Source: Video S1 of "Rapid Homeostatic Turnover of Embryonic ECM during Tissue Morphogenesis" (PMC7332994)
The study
The authors live-image fluorescently tagged basement membrane components in Drosophila embryos, from when they are first made, and use mathematical modelling to ask how stable this extracellular matrix is.

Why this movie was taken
It is an in vivo pulse-chase experiment to test the model. One embryo is shown in two channels by widefield fluorescence microscopy. Top left, green: ColIVα2-GFP-trap, collagen IV tagged at its own gene. Bottom left, magenta: mScarlet-ColIVα1, a red collagen IV made only under srpHemo-Gal4, a driver specific to hemocytes, the main collagen IV producers. The embryo is mutant for muscle myosin heavy chain (Mhc1), so it neither twitches nor hatches; other development is largely normal. The images probably include embryo autofluorescence. Right: a graph of normalised intensity against time in matching colours, apparently the mean ± SEM of many embryos (28 in the matching figure), with autofluorescence subtracted. Clock in hours:minutes from stage 15, 00:00 to 20:00. Scale bar 100 µm.

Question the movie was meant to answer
How does the level of each collagen IV label change over time, and do the two behave alike or differently?

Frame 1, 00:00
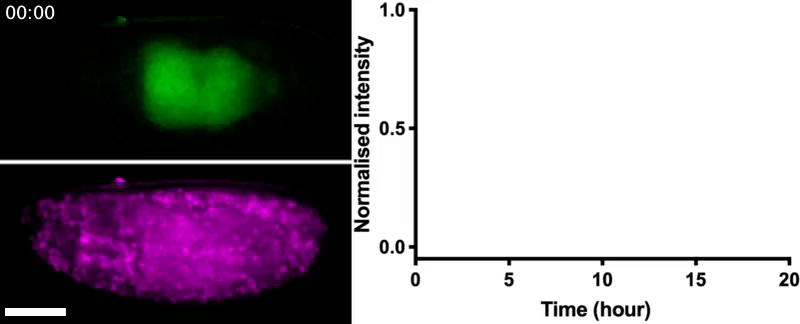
Collagen IV is a trimer of two α1 chains and one α2 chain. Cells assemble it in the ER, secrete it and crosslink it into the basement membranes that wrap the gut, muscles, nerve cord and epidermis. In fly embryos hemocytes make most of it, spreading from the head through the body as they do so. The amount of label at any time reflects synthesis minus loss, so a rising signal alone cannot reveal how long the protein lasts. Here ColIVα2-GFP reports production from its own gene, while mScarlet-ColIVα1 depends on the hemocyte driver. If that driver's output falls, the red label becomes a pulse whose later decay reports collagen turnover. The Mhc mutation keeps the embryo still and in its shell for the long chase.

At stage 15 the hemocytes have already dispersed and are making tagged collagen: mScarlet marks bright cell-sized spots from head to tail, probably largely protein still inside the cells, over a diffuse haze. GFP shows no comparable pattern. Its central, notched glow is most likely yolk autofluorescence within the midgut, which is starting to constrict, so endogenous collagen IV is still scarce relative to that background. The graph is empty, so neither trend is known yet.

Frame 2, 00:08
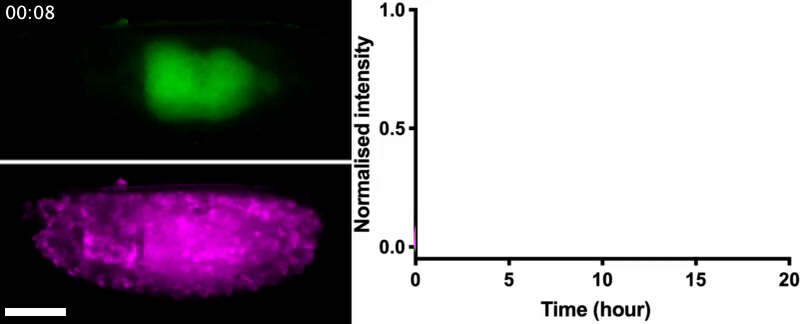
Hemocytes are still loaded with mScarlet-ColIVα1 and scattered from head to tail, so the red collagen pool is probably still being filled. The diffuse signal over the middle of the embryo is brighter than eight minutes ago, while the cell-sized spots around the edge persist but look softer. Synthesis alone is unlikely to explain so quick a rise, because new chains must fold, assemble into trimers and mature as fluorophores. The embryo has also shifted slightly, so a small roll or focus change probably contributes. The red haze ends abruptly at the same front edge as the GFP-channel midgut glow, so part of it is probably yolk autofluorescence rather than collagen.

ColIVα2-GFP still shows no clear matrix pattern. The notch in the midgut glow looks slightly deeper, consistent with continuing constriction. The graph's first sliver lies near zero, so both labels' time courses have yet to emerge.

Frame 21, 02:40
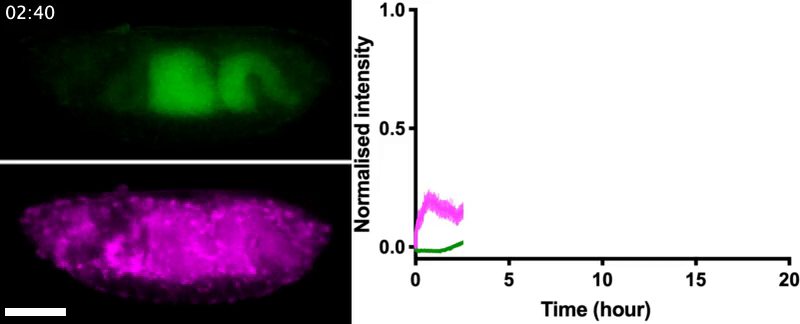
The two collagen IV labels are already on different schedules. Mean mScarlet-ColIVα1 climbs to about 0.2 within the first 45 minutes, then sags to about 0.13 by 2.2 hours. ColIVα2-GFP stays flat, slightly below zero, until roughly 1.5 hours and only then begins to rise. In this embryo the early red bump lies almost entirely over the yolk-filled midgut, while the tail stays level and the head shows no clear dip. It appears in the embryo average too, so one embryo's roll cannot be its main cause. Yolk autofluorescence changing as the gut draws together is a likely contributor, although uneven production is possible. The dip should therefore not be read as collagen turnover.

Hemocytes remain spread through the body as smaller, more discrete mScarlet spots, with a strong cluster behind the head that for a time rings a dark core just ahead of the midgut, perhaps the foregut. They are perhaps rounding up or exporting collagen, but individual cells cannot be followed.

Faint GFP now extends beyond the midgut toward both ends, fitting the start of endogenous collagen accumulation. Meanwhile the midgut constriction deepens into separate chambers, the rear one bending into an arch, so this shaping proceeds without functional muscle myosin. In other work it depends on non-muscle myosin II in the visceral mesoderm (PMC11977022).

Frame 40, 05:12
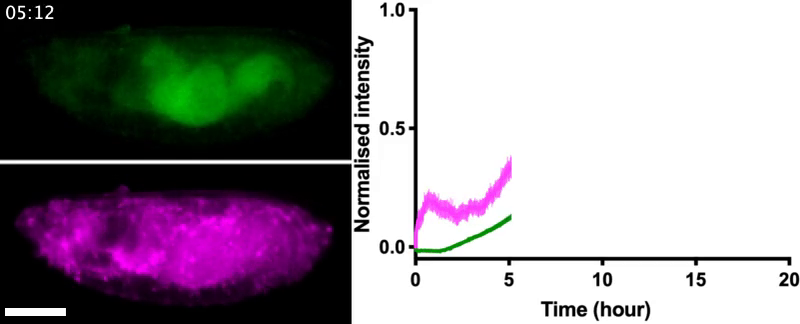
Both collagen IV pools are now growing, so synthesis outpaces loss for each. ColIVα2-GFP climbs steadily from about 0.02 to 0.13, while its faint signal brightens in the head and around the gut, as expected if endogenous collagen is accumulating throughout the body. Mean mScarlet-ColIVα1 stays near 0.15 until about 3.5 hours, then rises increasingly fast to roughly 0.35, so the hemocyte-driven pulse is still being loaded. In this embryo the head gains most, brightening by roughly 40% while the midbody and tail average change little, although the head also extends forward and adds to that figure. Because the curves are normalised, their heights do not compare absolute amounts.

Hemocyte spots become less distinct against a broader mScarlet haze, probably because secreted collagen is joining matrix, though overlapping tissue and focus could also hide cells, and no basement membrane sheets are resolved.

The midgut's front chamber loses its block shape, bulges ventrally and folds into a convoluted gut. The brightest red haze moves with it, supporting a yolk contribution, although collagen around the gut could add to it.

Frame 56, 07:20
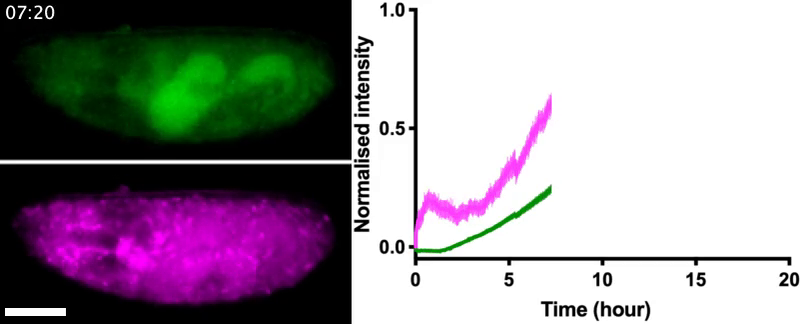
Both collagen IV pools keep growing, and no chase has begun: a label whose production had stopped could not climb like this. Mean mScarlet-ColIVα1 goes from about 0.35 to 0.6 and ColIVα2-GFP from about 0.13 to 0.24, the latter slightly faster than before. Both curves falter briefly near 5.4 hours, then resume. Because the two labels have different drivers, that shared step is more likely a measurement effect than collagen loss.

mScarlet now fills the ventral and rear body that was dim at 05:12, and hemocyte spots blend into it, as expected if secreted collagen is spreading into matrix. However, ventral brightness roughly doubles in both channels together between about 5.6 and 7.2 hours, so the descending gut loop, or a small roll bringing other tissue into view, probably contributes. The red haze follows the midgut chambers less closely than at 05:12, so a growing share of it is probably collagen rather than yolk. GFP also brightens outside the gut, mainly ventrally and toward the rear.

Behind the head, the bright mScarlet patch becomes more compact, and thin lengthwise strands sharpen ahead of it, perhaps collagen lining foregut or salivary tissue. Meanwhile the midgut's front loop tilts toward the ventral wall, so gut folding continues.

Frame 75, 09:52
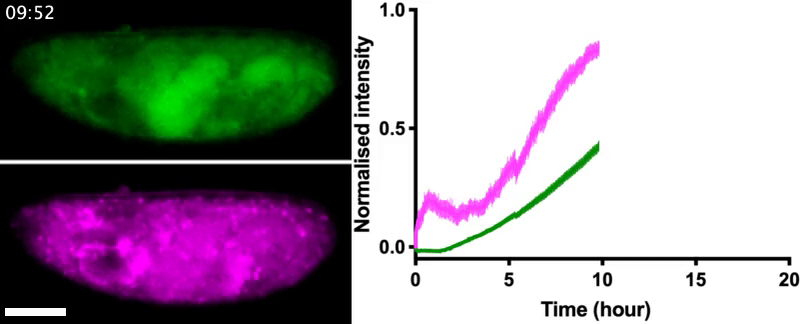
Both collagen IV pools still grow, but their rates are converging. Mean mScarlet-ColIVα1 rises from about 0.6 to 0.84, flattening after roughly 8.5 hours, while ColIVα2-GFP steepens slightly, from about 0.24 to 0.42. Hemocyte-driven synthesis therefore exceeds loss by a shrinking margin. Either the driver's output is falling or loss is growing with the pool; only a later decline could begin to separate these. GFP's steady climb shows that total collagen IV synthesis continues to outpace loss.

mScarlet increasingly outlines internal structures: its bright rim sharpens around a dark oval behind the head, probably an organ being wrapped in basement membrane, though blurred hemocytes could contribute. A ventral patch toward the rear also intensifies, partly matched by brighter GFP, so local collagen, gut autofluorescence or tissue shifting into focus are all possible. Discrete mScarlet spots persist along the dorsal edge, so hemocytes probably still hold labelled protein. The main midgut loops barely move, but stand out less as GFP brightens around them.

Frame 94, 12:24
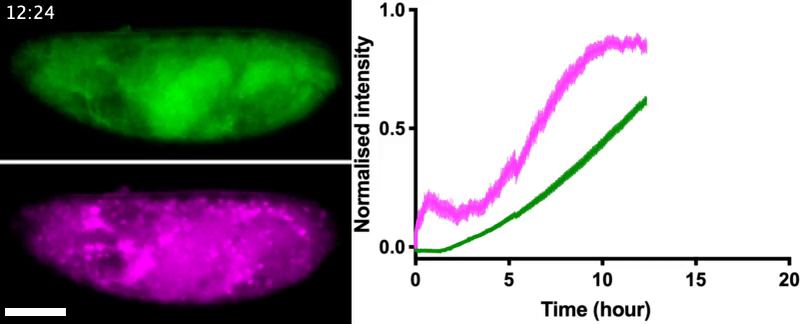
The hemocyte-driven collagen pool has stopped growing while the endogenous one has not, so the two labels have now parted. Mean mScarlet-ColIVα1 levels off near 0.86 from about 10.5 hours, whereas ColIVα2-GFP keeps climbing from about 0.42 to 0.62, at least as fast as before. A plateau means that synthesis equals loss, but not at what level. In this embryo a nearly level total hides regional change: mScarlet in the head falls by about a quarter, the midbody holds steady, and a dorsal cluster toward the rear brightens. GFP in the same part of the head keeps rising, so that tissue has not simply left focus. Labelled collagen is therefore probably already being lost there, although movement of head tissue or departing hemocytes could contribute. GFP's climb argues against a general halt in collagen IV production, and favours a change specific to the driver or red label.

mScarlet spots stand out more sharply along the dorsal edge and in a row toward the rear. They are probably hemocytes, but retained or engulfed label would look like new synthesis. The rear ventral mScarlet patch dims slightly while a GFP focus there sharpens, probably through tissue movement or focus rather than turnover. GFP brightens across the body, further blurring the midgut loops.

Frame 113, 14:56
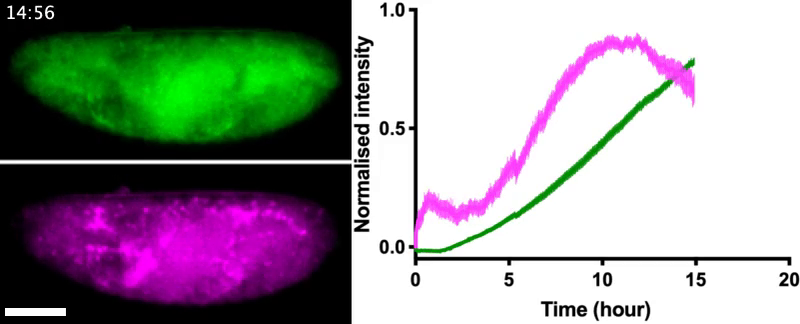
The hemocyte-driven collagen pool is now shrinking, so loss exceeds synthesis and the chase has probably begun. Mean mScarlet-ColIVα1 falls from about 0.86 to 0.67 after roughly 12 hours, which weakens the idea that the plateau was simply stable protein. If production had stopped, this slope would imply a half-life of roughly eight hours. That is only a net figure: continuing synthesis would hide faster turnover, while photobleaching would exaggerate it.

ColIVα2-GFP still climbs, from about 0.62 to 0.78, so endogenous synthesis is replacing collagen faster than it is lost. Its slope eases slightly near 12 hours, so a small measurement effect could be shared, but it cannot readily explain the opposite trends. The curves' crossing has no biological meaning, because each is normalised.

The loss is uneven in this embryo. Diffuse mScarlet drops by about a fifth in the head, while the midbody and rear fall by only a few per cent. Uniform bleaching would not spare the trunk in this way, although yolk autofluorescence may mask part of the loss there. The dorsal spots, a dorsal cluster toward the rear and the patch behind the head persist; these may be hemocytes or deposits retaining label. GFP sharpens a curved ventral outline toward the rear, possibly basement membrane around gut.

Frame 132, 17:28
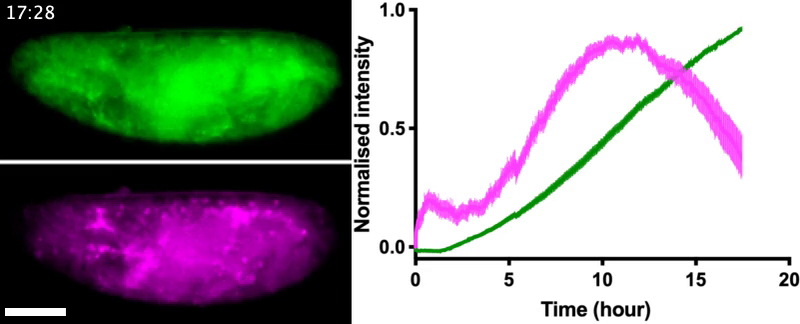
The hemocyte-derived collagen pool is now being lost faster, while the endogenous pool keeps being replenished. Mean mScarlet-ColIVα1 falls from about 0.67 to 0.38, whereas ColIVα2-GFP rises from about 0.78 to 0.92, slightly more slowly than before. Unlabelled collagen cannot dilute total fluorescence, so labelled protein must be disappearing or bleaching.

The red slope now corresponds to halving in about three hours. A constant fractional loss alone would flatten as the pool shrank; this steepening fits synthesis still switching off, although faster degradation could contribute. Regions also join the decline at different times here: the head continues the fall it had already begun, losing another quarter, and only now do the midbody and rear drop clearly, by roughly 8% and 15%. The wider error band suggests that embryos are diverging, or that fewer contribute.

Diffuse mScarlet therefore dims most in the head. The dorsal cluster toward the rear does not dim and dorsal spots persist, perhaps as hemocytes holding undegraded label. Haze over the midgut also persists, so yolk autofluorescence probably still contributes there. GFP brightens ventrally behind the head, where small foci become clearer, consistent with continued endogenous production.

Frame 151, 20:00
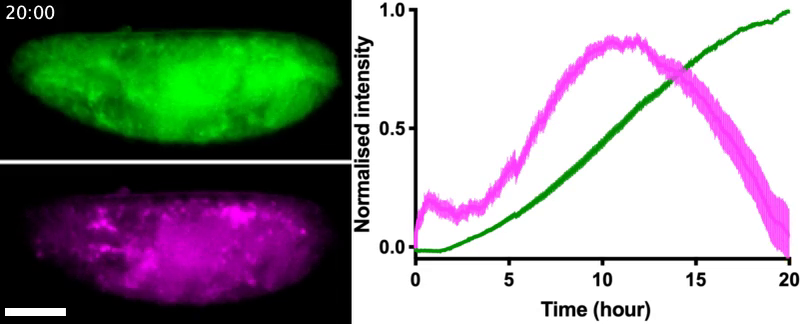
The hemocyte-derived collagen pulse is almost gone from the embryo average, while endogenous collagen IV still accumulates. Mean mScarlet-ColIVα1 falls from about 0.38 to 0.06, slowing after roughly 19 hours, and ColIVα2-GFP creeps from about 0.92 to 1.0. Labelled collagen is therefore largely lost within about eight hours of the plateau's end, so the endogenous pool probably also turns over and its rise is synthesis outrunning that loss. Faster clearance of driver-made α1, or bleaching of mScarlet, remains possible, though steady bleaching alone would not produce this accelerating fall.

In this embryo diffuse mScarlet now dims throughout, proportionally most in the head, by nearly 30%, against 10–15% in the midbody and rear. Total brightness returns almost exactly to its level at 00:00, when hemocytes were already labelled. The graph's zero therefore does not mean that no label is left, and halving times read from the curve depend on how background was subtracted. The dorsal cluster toward the rear has barely dimmed since it formed, and dorsal spots also persist, whereas the clusters behind the head are fading more slowly than the haze around them. These are probably hemocytes or deposits retaining label. GFP stays widespread, with ventral foci still distinct.

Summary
Hemocytes make most of the embryo's collagen IV, about 70% by one estimate (PMC5714436), and export it into basement membranes, where its amount reflects synthesis minus loss. At 00:00 mScarlet-ColIVα1 marked cell-sized spots from head to tail, whereas GFP mainly showed probable yolk autofluorescence in the midgut. Mean mScarlet rose to about 0.2, dipped to 0.13, then climbed from about 3.5 hours to a plateau near 0.86 at 10.5–12 hours. Meanwhile diffuse signal spread through the body, probably as secreted collagen joined matrix, although no membrane sheets were resolved. It then fell with increasing speed to about 0.06 at 20:00, so loss had overtaken synthesis, most likely because the driver's output declined. In this embryo the head began losing label near 10 hours and the midbody and rear clearly only after about 15 hours. ColIVα2-GFP began rising near 1.5 hours and continued to 1.0, slowing late: endogenous synthesis kept outrunning loss. If both labels are degraded alike, the growing matrix is continually replaced. The midgut still constricted and folded without muscle myosin, consistent with its reported use of non-muscle myosin II (PMC11977022).

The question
The two labels behave differently, and the movie answers this clearly. Both rise from about 3.5 to 10 hours. By 14:56 mScarlet-ColIVα1 is falling while ColIVα2-GFP still climbs, and at 20:00 they are at opposite ends of the scale. What this says about stability is answered only partly by this movie, which does not show driver output. The study's text for its companion movies fills part of the gap: a destabilised GFP reporter shows srpHemo-Gal4 peaking in early stage 17, and photoconverted collagen IVα1 is lost with a half-life of about 4 hours. The loss of mScarlet over about eight hours agrees with turnover within hours. Bleaching or faster clearance of driver-made α1 is still not excluded, and normalisation hides absolute amounts. This embryo ends about as bright in mScarlet as it began, so the near-zero endpoint depends on background subtraction.

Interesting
1. A dorsal mScarlet cluster toward the rear stays bright while the diffuse signal in the head falls by about two thirds (09:52 to 20:00). A confocal companion movie, apparently of the same two labels, likewise shows rounded, mScarlet-filled cells outlasting the fading membrane outlines. Hemocytes may retain or engulf labelled collagen, whose fluorophore could survive in lysosomes, or may still make a little. The persistence is clear; the cause is a guess. Test with hemocyte and lysosome markers.

2. mScarlet's average fall accelerates instead of tapering as constant fractional loss would. Residual synthesis may be fading, proteolysis may increase as the larva matures, or regions may simply start losing label at different times, as head and trunk do here. The shape is fairly certain until the last hour, when errors are widest; the regional order rests on one embryo. Test by measuring decay by region in many embryos, repeating the photoconversion at several ages, and using matrix metalloproteinase mutants.

3. mScarlet rises and dips before GFP appears (02:40). Here the bump lies over the yolk-filled midgut, so autofluorescence probably explains much of it. Hemocytes nevertheless carry mScarlet before GFP is detectable, so driver-made α1 might outpace its α2 partner and, without it, be retained or degraded. Confidence in that is low. Test with unlabelled sibling embryos, confocal imaging with an ER marker, and α2 co-expression.

